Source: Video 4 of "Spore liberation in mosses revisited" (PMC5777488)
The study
The authors film how the spore capsules of the moss Brachythecium populeum, and the teeth around the capsule mouth (the peristome), respond to wetting and drying, and relate this to tooth anatomy. The peristome has an outer ring of teeth (exostome) and an inner ring (endostome).

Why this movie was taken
Other recordings in the study used a single remaining outer tooth; this one shows an intact capsule with its whole peristome. The peristome had been wetted with a water droplet, while the capsule itself was not hydrated, and was filmed as it dried in room air (about 25 °C, about 40 % relative humidity). Single greyscale view through a stereomicroscope with a high-speed camera; no stain or fluorescent marker. Recording was at 1000 frames per second with all images stored, and the movie is described as slow motion ×200; the real interval between frames of this file is not stated directly. No clock or scale bar; outer teeth average about 306 µm long.

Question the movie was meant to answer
What happens at the mouth of an intact capsule while its wetted peristome dries, and do any spores leave, where and how?

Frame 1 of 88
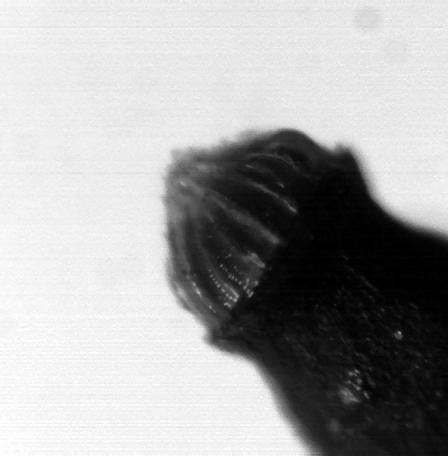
The mouth of a moss spore capsule is closed by its peristome. In mosses of this type, 16 outer teeth arch over a more delicate inner ring (endostome). The teeth are dead wall remnants, so their movement needs no living cells or turgor. Each outer tooth has two bonded layers that swell and shrink by different amounts and at different rates, so it bends as water enters or leaves. In related work on this species, wet teeth close the mouth, and drying teeth flick outward, then partly straighten. With the urn itself not hydrated, this recording asks whether peristome drying alone opens an intact mouth and frees spores.

At this moment the mouth is still shut: the outer teeth rise from the rim as long, ridged strips and converge into a dome, as expected of wetted teeth. The beaded lines near some tooth bases probably mark the cross-walls of the former cells. On one flank a tooth bows outward near its base, while its distal part still seems to lie with the others. Drying may already be bending it against tips held by overlap or residual water, though one frame cannot show this. No spores are visible in the air; the fuzzy material along the dome could be adhering spores or tooth ornamentation.

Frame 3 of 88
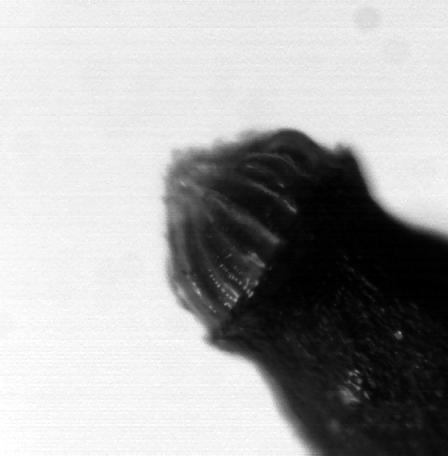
The peristome stays shut over this interval. The tooth bases, their cross-wall rows and the outward bow on the flank all hold their positions, so any water lost from the walls has not yet moved the ring as a whole. The one candidate change lies along the fuzzy margin between the bowed tooth and the dome's apex, where a small bump stands out more clearly and slightly closer to the apex. It could be a distal tooth edge or an adhering spore beginning to shift as the bowed tooth pulls on its neighbours. It is so slight, and appears so late in the interval, that I would not yet call it tooth movement.

This fits a tooth still held near its tip while its base is bent, but stillness alone cannot show that strain is building: the tooth may simply be drying slowly. No spore has visibly left the mouth.

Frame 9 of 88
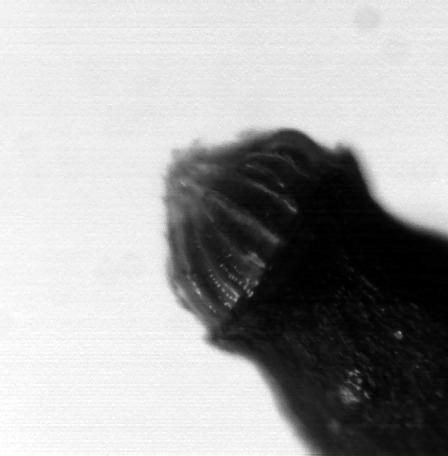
Something small is now travelling over the closed mouth, while the peristome itself holds its shape. The bump on the margin between the bowed tooth and the apex has moved steadily toward the apex, by roughly a tenth of a tooth length, leaving a smoother edge behind. The shift I hesitated over earlier was therefore probably the start of real motion.

The bump is about the size expected of a moss spore or a small spore clump, so it may be a loose grain drifting close to the surface. Alternatively, it could be the edge of a tooth tip sliding on the partly hidden side as drying shifts its hold. The first seems likelier to me, because the bowed tooth, its neighbours and their cross-wall rows show no matching movement, though the silhouette cannot settle it. The bow has not sprung free, and this movement alone does not show that the mouth has opened or released a spore.

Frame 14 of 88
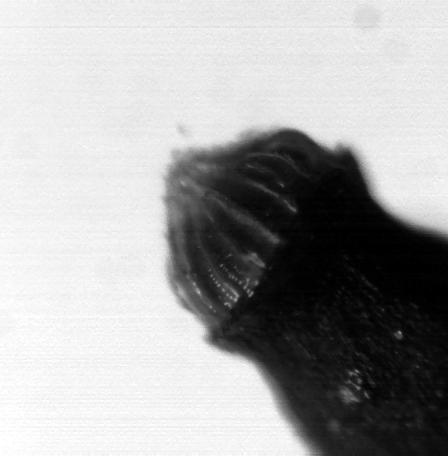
A small particle has now come free of the peristome and hangs in the air just outside the dome, near its apex, while the mouth stays closed. This is the same bump that was creeping along the margin. It kept sliding toward the apex, then lifted off and turned outward, moving away faster in the last part of the interval. The visible gap between it and the teeth makes my alternative of a sliding tooth edge unlikely. Its size suits a single spore or a small clump, though it is too blurred to identify.

No visible tooth flicked it off: the bowed tooth, its neighbours and the cross-wall rows are unchanged. The particle probably lay on the outer surface and was lost as drying weakened its hold, with an air current carrying it, although a small hidden tooth movement could have nudged it. Its departure therefore does not show that spores are escaping from inside the urn.

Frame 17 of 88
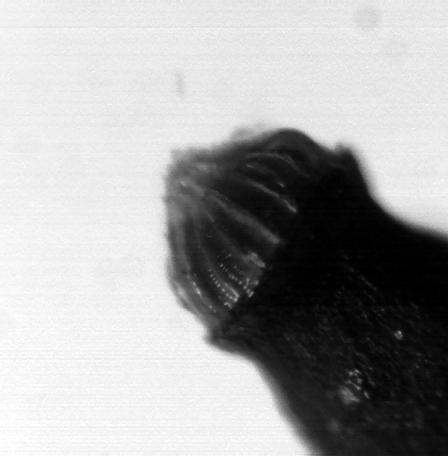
Loose material is now leaving along the flank beside the bowed tooth, while the visible outer teeth hold their closed dome. The freed particle moves about another third of a tooth length from the mouth, each step longer than the last, and its image stretches along its path. A grain this small, flicked by a tooth, should lose speed quickly to air drag. Its continued acceleration without contact suggests that moving air is carrying it, although the source of that air is not visible.

Behind it, the blurred shoulder of fuzzy material that has lain against the bowed tooth since the start now rises and shifts slightly toward the apex, with a fainter patch beside it. It kept its shape and place until about the time the first particle lifted off. These are probably more spores or spore clumps following the first particle's route, though a hidden tooth edge lifting remains possible. A second source weakens my suggestion of one stray surface grain. Because this mass was already on the outline of the dome before it moved, a store of loose spores on the teeth would explain it as well as a gap on the far side of the bowed tooth. The opening itself cannot be seen.

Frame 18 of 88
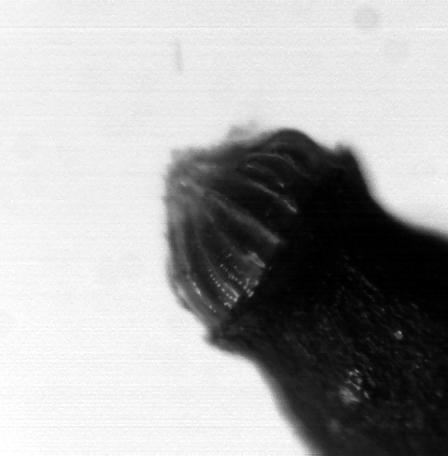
The peristome continues to shed loose material beside the bowed tooth without any outer tooth visibly flicking. In this single step the freed particle travels roughly a fifth of a tooth length farther from the mouth, and its streak is about as long as that step. It is therefore still moving fast well clear of the teeth, where a spore-sized grain thrown once should be slowing, so moving air remains the better explanation.

The mass on the margin rises a little higher and shifts toward the apex, with the fainter patch advancing alongside it. Both follow the first particle's early direction, which favours spore clumps being drawn along the same path. However, the mass is now more angular and still joins the margin, so an out-of-focus tooth tip or endostome fragment beginning to lift on the far side is also possible. Detachment would separate these. The bow and cross-wall rows hold their positions, so any opening there remains hidden.

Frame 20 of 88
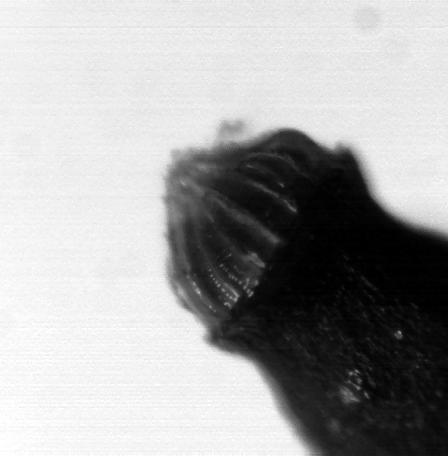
Part of the loose mass beside the bowed tooth is now lifting clear of the peristome, while the visible outer teeth stay closed. The mass and its fainter companion patch have drawn together into a two-lobed body. It has moved outward and toward the apex, leaving a pale gap beneath much of it. A faint strip still seems to join its apex-ward side to the margin.

The strip's foot has slid toward the apex too. A bending tooth or endostome segment would more likely pivot on a fixed base, so this favours a loose clump of spores, perhaps trailing others behind it. Until the strip breaks, an out-of-focus peristome fragment remains possible.

The first particle leaves the field still moving fast, and the clump is following its early route, consistent with moving air carrying both. The bow and cross-wall rows have not shifted, so no tooth flick is visible, and whether this material came from inside the urn or from the tooth surfaces remains hidden.

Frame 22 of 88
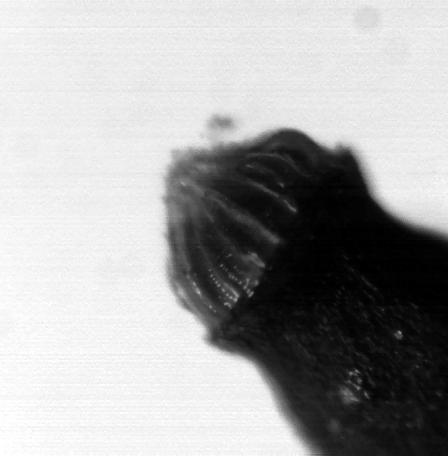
The peristome has now shed the two-lobed body beside the bowed tooth. The body hangs as a compact mass over open air, and the strip that tied it to the margin has thinned to a faint haze with a small speck trailing on its apex-ward side. An attached tooth tip or endostome segment would have kept its base, so this detachment favours a clump of spores. Scaled roughly against the average tooth length, the blurred body is some tens of micrometres across, enough for several moss spores, though a broken wall fragment is not excluded.

The clump drifts about a tenth of a tooth length, mostly along the dome toward the apex and only slightly outward, far slower than the first particle did when leaving the field. That particle also began slowly near the teeth, so the clump is probably still in slower air close to the surface. The bowed tooth and its neighbours do not move, so nothing visible flicks it, and its origin inside or outside the urn stays hidden.

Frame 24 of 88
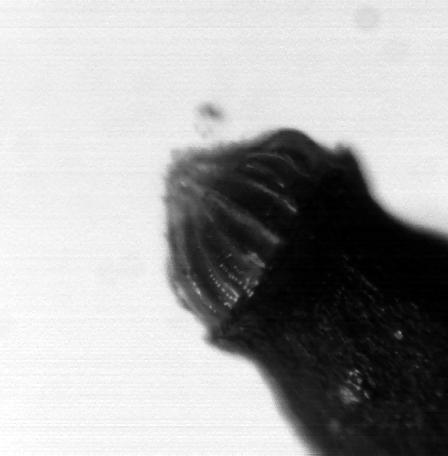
The shed clump is now leaving the peristome surface for open air, taking smaller material with it. It moves about an eighth of a tooth length, and its path turns from along the dome toward outward, with the second step a little longer than the first. The first particle also turned outward and sped up without touching a tooth, so the repeat strengthens the case for an air current, with faster air farther from the mouth.

The haze that trailed beneath the clump has cleared the margin as a few faint specks that keep pace with it. These are probably single spores or small groups, which makes an attached tooth or endostome segment very unlikely. The clump's long axis also tilts, as if it is tumbling, though a changing blur could mimic this.

The bowed tooth and its neighbours remain still, so drying has produced no visible flick, and whether the spores came from inside the urn remains unresolved.

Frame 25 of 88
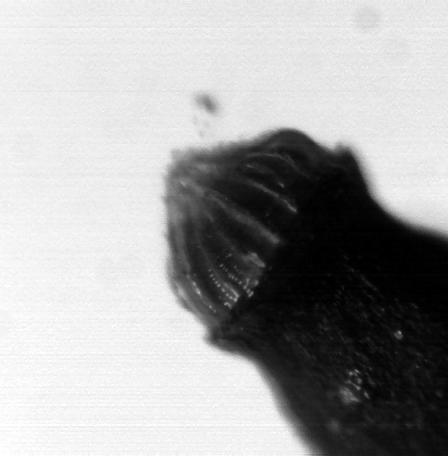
The shed clump is being carried farther from the peristome and is turning as it goes, while the finer material behind it spreads out. It moves roughly a fifteenth of a tooth length, now mainly outward and only slightly toward the apex. Its long axis swings by about another 20 degrees in the same sense as before, so tumbling now seems more likely than a changing blur. The clump keeps its outline, so its grains probably still stick together, perhaps through residual moisture.

The trailing haze has resolved into about three faint specks. My statement that they keep pace needs correcting: the one nearest the teeth lags clearly and the gap to the clump widens. Grains this small should follow the local air closely, so the lag fits slower air near the surface, and such shear could also turn the clump.

The bowed tooth and its neighbours stay still, so no visible tooth is driving this departure.

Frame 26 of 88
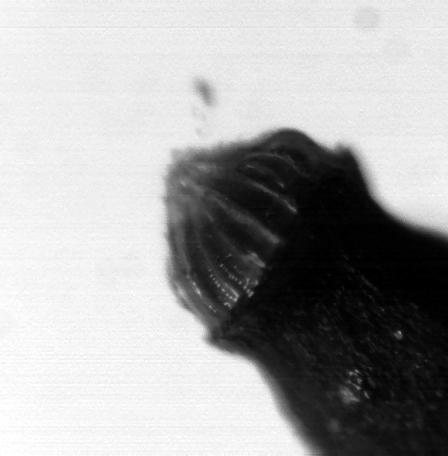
The departing spore material is being drawn out into a trail, with each piece moving faster the farther it lies from the teeth. The clump travels about a twelfth of a tooth length, almost straight outward and a little farther than in the last step. The outermost faint speck nearly matches it, the middle one covers roughly half that distance, and the one nearest the teeth barely moves. This graded spacing strengthens the case for slow air at the peristome surface and faster air beyond it, although the pieces could also differ in size or depth.

The clump's long axis swings again toward the direction of travel and its image lengthens. Shear could turn and align it, but blur along its path would look similar, so I am less sure of the tumbling than in my last note. It still shows no clear break-up.

The bowed tooth and the rest of the closed dome do not move, so drying has still produced no visible flick.

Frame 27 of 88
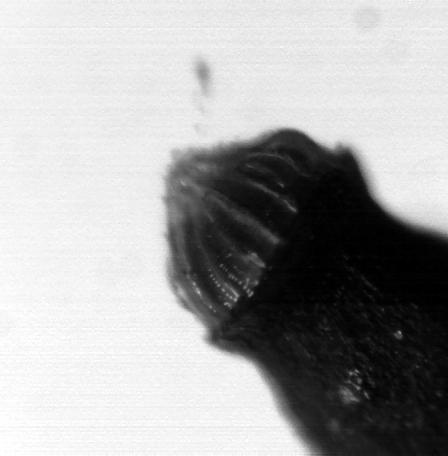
The spore clump is being carried away faster and may be starting to come apart, while the peristome that shed it stays shut. The clump moves outward by roughly an eighth of a tooth length, clearly more than in the last step and still without touching a tooth. Its outer end advances about twice as far as the end facing the teeth, so it becomes longer, paler and tapered, with a broad head and a narrow tail. Grains sliding off the rear in sheared air would produce this shape; longer motion blur explains some of the stretching but not easily the taper.

The specks behind it keep their graded speeds: the outermost nearly matches the clump, the middle one lags, and the one nearest the teeth, almost still before, now creeps outward too. This again fits air moving slowly near the peristome and faster beyond it.

The bowed tooth and the rest of the dome hold their shape, so drying teeth are not visibly driving this. Nothing more has lifted from the margin, but a small bump left where the clump had sat edges a few micrometres toward the apex, probably another loose spore or two.

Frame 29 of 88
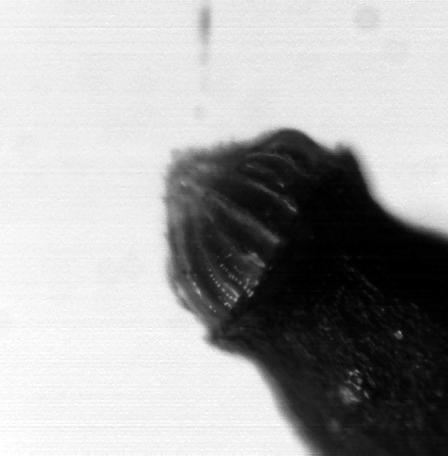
The shed spore material is accelerating away from the peristome and spreading into a line as it goes. The clump covers about a sixth of a tooth length in the first step and slightly more in the second. Such gains in speed far from any tooth fit grains carried by moving air rather than coasting after a flick, though the air's source remains unseen.

The clump narrows and lines up with its path, while its tail lengthens and fades behind a darker head. The outermost speck is now hard to separate from the tail. Shear is probably pulling grains from the rear, but motion blur also grows with speed, so break-up is not proven. The innermost speck, barely moving earlier, now advances steadily at about a third of the clump's speed, as expected once a grain leaves the slow air near the surface.

The bowed tooth and closed dome stay still. The small bump left on the margin slides several more micrometres toward the apex without lifting off, as the first particle did before it left.

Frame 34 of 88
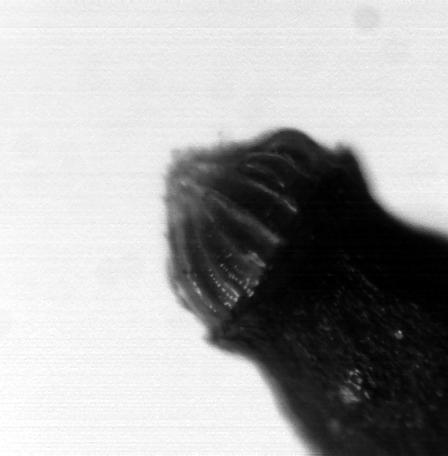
The peristome has lost the whole spore trail to the air and is now starting to give up a further small piece from the same margin. The clump and then its tail leave the field. The innermost speck, which once barely moved, follows, and its step roughly doubles, from about a tenth to nearly a fifth of a tooth length, while its image stretches into a streak. At the same distance from the teeth this small speck goes at least as fast as the much larger clump did. Settling under gravity would favour the clump, so air that speeds up away from the surface explains both better, and the clump led because it reached faster air first.

The small bump that has been sliding from the clump's former seat beside the bowed tooth continues toward the apex and rises, ending as a faint speck on a thin stalk. The earlier pieces left in the same way, so this is probably another spore or small group lifting off, though it has not clearly detached.

The bowed tooth and its neighbours hold their places on the rim. Repeated shedding from one place suggests a local store of loose spores there, either on the teeth or at a hidden gap.

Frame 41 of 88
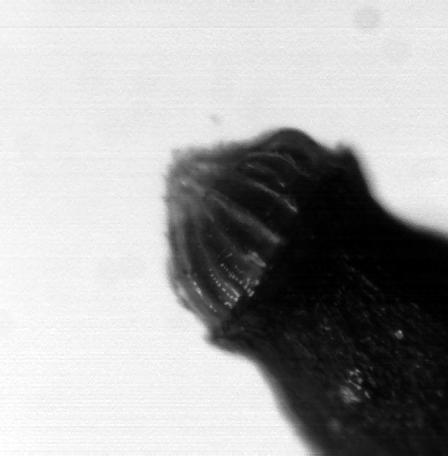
The peristome has now released the small piece, and it is drifting into open air while the outer teeth stay closed. Its faint stalk has given way to a clear gap, which confirms the detachment I left open. A low stub remains on the margin where the stalk stood, perhaps another grain or tooth ornamentation. The blurred speck is roughly 15 to 20 µm across when scaled to the average tooth, about right for a single moss spore or a pair.

It moves only about an eighth of a tooth length over the whole interval, first toward the apex and then almost straight outward. The earlier clump covered that much in a step or two once it was clear of the teeth. The air here may have slackened, or this grain may lie at a different depth in slower air. A flick would more likely give a fast start followed by slowing, whereas this grain starts at a creep and slowly quickens.

The bowed tooth, its neighbours and the cross-wall rows keep their places relative to the rim, so drying has not visibly opened the mouth. The whole capsule, teeth and urn together, shifts outward by slightly under a micrometre, probably swaying on its support rather than bending.

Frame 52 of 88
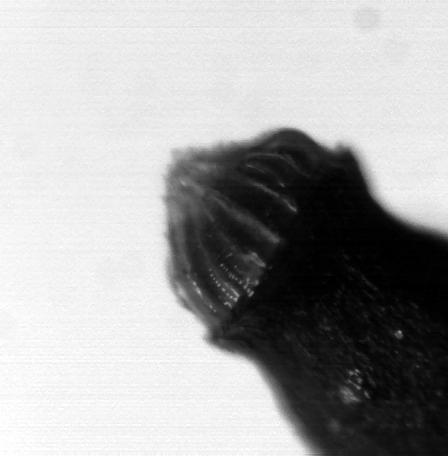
The last small grain has been swept off the peristome and out of view, speeding up as it went, while the mouth stayed shut. Its movement per frame rises from roughly a twentieth to a sixth of a tooth length, and its image stretches into a streak before it leaves. It touches no tooth on the way. At equal distances from the teeth it moves more slowly than the first particle and the clump's trail did, by roughly a third. Slackened air, or a path through slower air at another depth, therefore remains a good explanation for its late, slow start. Its path also bends away from the apex, which the earlier pieces' paths near the teeth did not do, so the flow probably varies with time or around the dome.

Nothing new lifts from the margin, so the loosest spores there may be used up for now. The ridges on the teeth look slightly shifted, but the rim and urn move with them: the whole capsule swings about 1.5 µm from its place and starts back. That is sway of the specimen, perhaps from the same moving air or from vibration, not a twist of drying teeth.

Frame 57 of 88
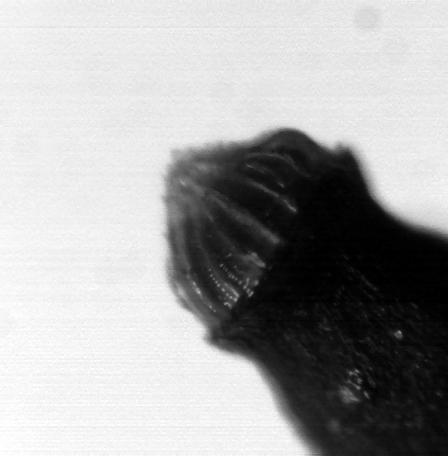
The peristome loses no spores to the air over this interval, but its margin does not stay at rest. A new blurred bump appears within one or two frames on the fuzzy edge, just apex-ward of the stub, and then slides a few micrometres toward the apex. The first particle and the last small grain both slid along this margin before lifting off, so this is probably another spore or small group coming into view from the hidden side. Its sudden arrival is different from their slow creep. A small hidden shift of a tooth edge or endostome segment could have pushed it out, and the edge beside it darkens slightly at the same moment, but nothing on the visible side shows such a movement.

The bowed tooth, the ridges of its neighbours and the cross-wall rows keep their places relative to the rim, while the whole capsule continues swinging back toward its starting position. The loose supply was therefore not exhausted, as I had suggested; departures only paused. The steady bow does not show that drying has stopped: in slow motion this interval is probably only a small part of the drying time, and water could be leaving the walls without enough bending to see.

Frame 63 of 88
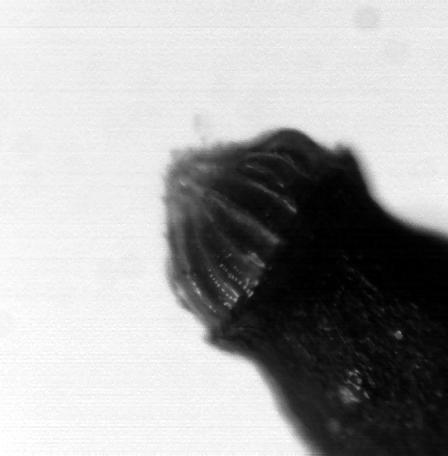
The peristome has resumed shedding after its pause, with two pieces leaving from the margin between the bowed tooth and the apex in different ways. The recently emerged bump keeps sliding toward the apex and rises, by some 15 µm in all, until it stands as a small speck at the edge. This repeats the slow creep seen before earlier departures. Meanwhile a larger, fainter body comes over the margin on its apex-ward side and separates as a streak ahead of the speck. Both are probably one or a few spores, blurred by motion and by lying out of focus.

The leading body departs more quickly than the earlier pieces. It rises within about three frames, shifting slightly toward the apex and then mainly outward, and its latest step, roughly a tenth of a tooth length, is longer than the one before. It shows no slow creep of its own, perhaps because it came from the hidden side. A stronger puff of air, or a source more exposed to it, could explain this, but so could a small tooth movement out of view.

The bowed tooth, its neighbours and the cross-wall rows hold still, so spores again leave a mouth that looks closed, without a visible flick.

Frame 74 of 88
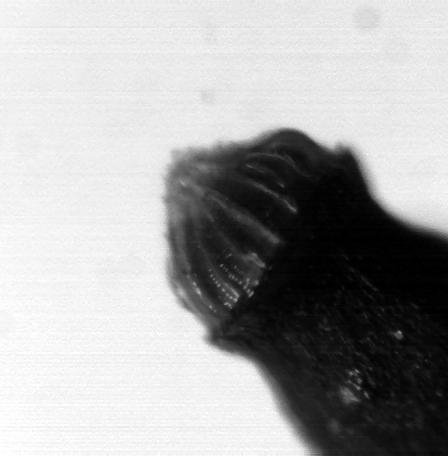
The peristome sheds another short train of spores while staying shut. The leading piece leaves the field, lengthening its steps from roughly a tenth to a sixth of a tooth length per frame. Beside the speck waiting at the margin, a second, fainter piece shows up about two frames after the leader clears, probably rising from the same stretch of edge, and overtakes it. Both are probably single spores or small groups. They follow nearly the same outward path, bending slightly away from the apex, and both speed up. The outer one ends moving more than twice as fast as the inner one.

Where these pieces pass similar distances from the teeth, they travel at broadly similar speeds, so distance from the surface sets much of the pace. That fits persistent moving air, and it weakens my suggestion that a hidden tooth flick propelled the leader, though one could still have loosened it. If successive frames are about a millisecond apart, these speeds, some tens of millimetres per second, also far exceed the settling speed of spore-sized grains.

The bowed tooth, its neighbours and the cross-wall rows hold their shape, and after this second piece nothing more lifts from the margin. Drying has not visibly opened the mouth, and the spores' origin, inside or outside it, remains hidden.

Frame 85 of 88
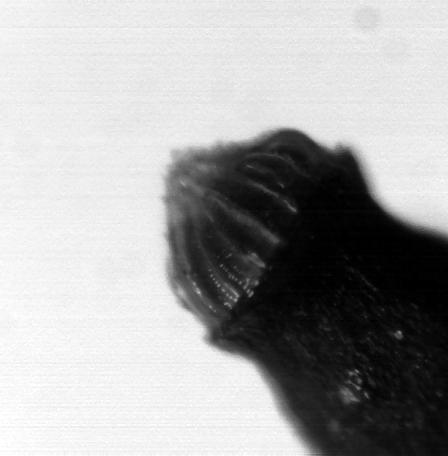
The peristome loses the last of this spore train to the air and then rests, still closed. The outer speck has left the field, and the inner one follows almost straight outward. Its pace rises from roughly a tenth to a sixth of a tooth length per frame, and its image stretches before it disappears. It repeats its leader's speeding-up, which again fits moving air. A puff driven out of the urn should weaken with distance, so air passing the capsule from outside seems the likelier source, though the flow itself is unseen.

No new piece lifts from the margin, and the bowed tooth, its neighbours and the cross-wall rows hold their shape. So far, every clear departure has come from the margin between the bowed tooth and the apex, without a visible flick. Small, local losses from an apparently closed mouth are therefore possible, but whether drying loosened these spores, or whether they came from inside the urn, remains unproven.

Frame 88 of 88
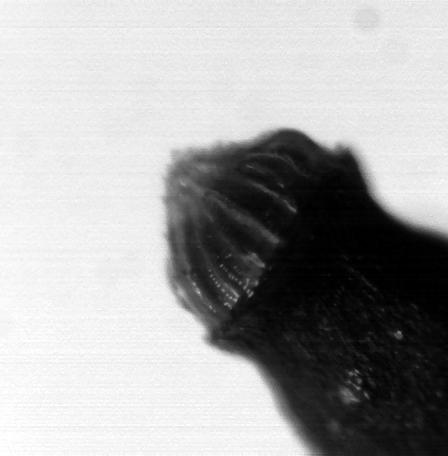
The peristome ends the recording still shut, with no spore in the air near the mouth, but its margin is not quite at rest. A faint bump is starting to rise on the fuzzy edge just apex-ward of the stub, where the bump that led to the last train appeared. It is probably another loose spore or group, too slight to call a release. The bowed tooth, its neighbours and the cross-wall rows hold their places relative to the urn, apart from a barely detectable sway of the whole capsule.

If each frame is about a millisecond, the whole movie covers only about a tenth of a second. The tooth walls could therefore be losing water throughout without bending enough to show, so the unchanged dome does not mean that these teeth cannot open. In a companion recording of an intact wetted capsule, the dome also stayed shut after visible water had gone, then opened between two successive frames. In the related moss Brachythecium rutabulum, opening is complete by 69% relative humidity (PMC6303758), so full drying in this room's air would be expected to open the mouth.

Over this short span, small groups of probable spores left from one stretch of margin, apparently carried by moving air, and no visible tooth flicked them. A hidden gap beside the bowed tooth and spores lying on the tooth surfaces both remain possible sources.

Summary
Moss outer teeth are dead, two-layered wall strips, known from related work to bend as water enters or leaves. Here the wetted teeth kept a closed dome over an unwetted urn in every frame, and one tooth on the flank stayed bowed near its base. Teeth and urn swayed together by up to about 1.5 µm, mostly between frames 32 and 60; the teeth showed no bending beyond about 0.2 µm relative to the urn.

Between the bowed tooth and the apex, probable spores left in small groups. A first particle crept along the margin, was free by frame 14 and left the field at about frame 20. A multi-spore clump, lying against the bowed tooth since frame 1, detached by frame 22 and left with its trail by frame 34. A small grain slid from the clump's former seat, was free by frame 41 and gone by frame 50. A new bump appeared abruptly at frame 55, and a short train left between frames 61 and 80. Another faint bump was rising at the end. Most pieces started slowly near the teeth and sped up without touching one, so moving air probably carried them. If frames are about 1 ms apart, the movie covers roughly 0.09 s, too short to show most of the drying.

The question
The movie answers it partly. Particles consistent with spores do leave the intact mouth, singly and in clumps, from one stretch of margin beside the bowed tooth (frames 14, 22–34, 38–50 and 61–80). They drift off and accelerate; no visible tooth flicks them. Frames 1 and 88 show the same closed dome, so visible opening is not needed for small losses. The movie does not show whether drying loosened the grains, whether a hidden tooth moved, or whether they came through a gap from the urn or sat on the teeth. It also shows no tooth response to drying; in a companion recording a wetted dome stayed closed and then opened between two frames.

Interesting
1. Shedding is confined to one margin. The clump was already on the dome's outline in frame 1, and the next grain came from its seat. This suggests a local store of surface spores, though a leak beside the bowed tooth could have fed it. I am confident of the place, not the source. In another moss, Regmatodon declinatus, wet capsules with a closed peristome released no spores even in wind (PMC10656297), which makes leftover surface spores worth testing. A second camera, or labelled spores on the outer surface, could separate the two.

2. Distance from the teeth sets the pace more than size. At equal distances the large clump (frames 27–29) went no faster than its smallest trailing speck (frames 30–33), which argues against gravity as the main driver. The last specks (frames 70–79) moved at roughly half the first particle's speed at the same distance, so the air probably slackened, unless they lay at another depth. I am fairly sure of the air flow and less sure of its change. Electrostatic repulsion is not excluded. Still air, tracer smoke, a reoriented capsule and charge neutralisation would test these.

3. At frame 55 a bump appeared at the margin within one or two frames, while the capsule was swinging back, and led to the last train. A hidden tooth edge shifting, sway or a gust could have pushed a grain into view; I cannot tell which. A view of the far side at the same frame rate, with the capsule clamped, would show whether a tooth moved.

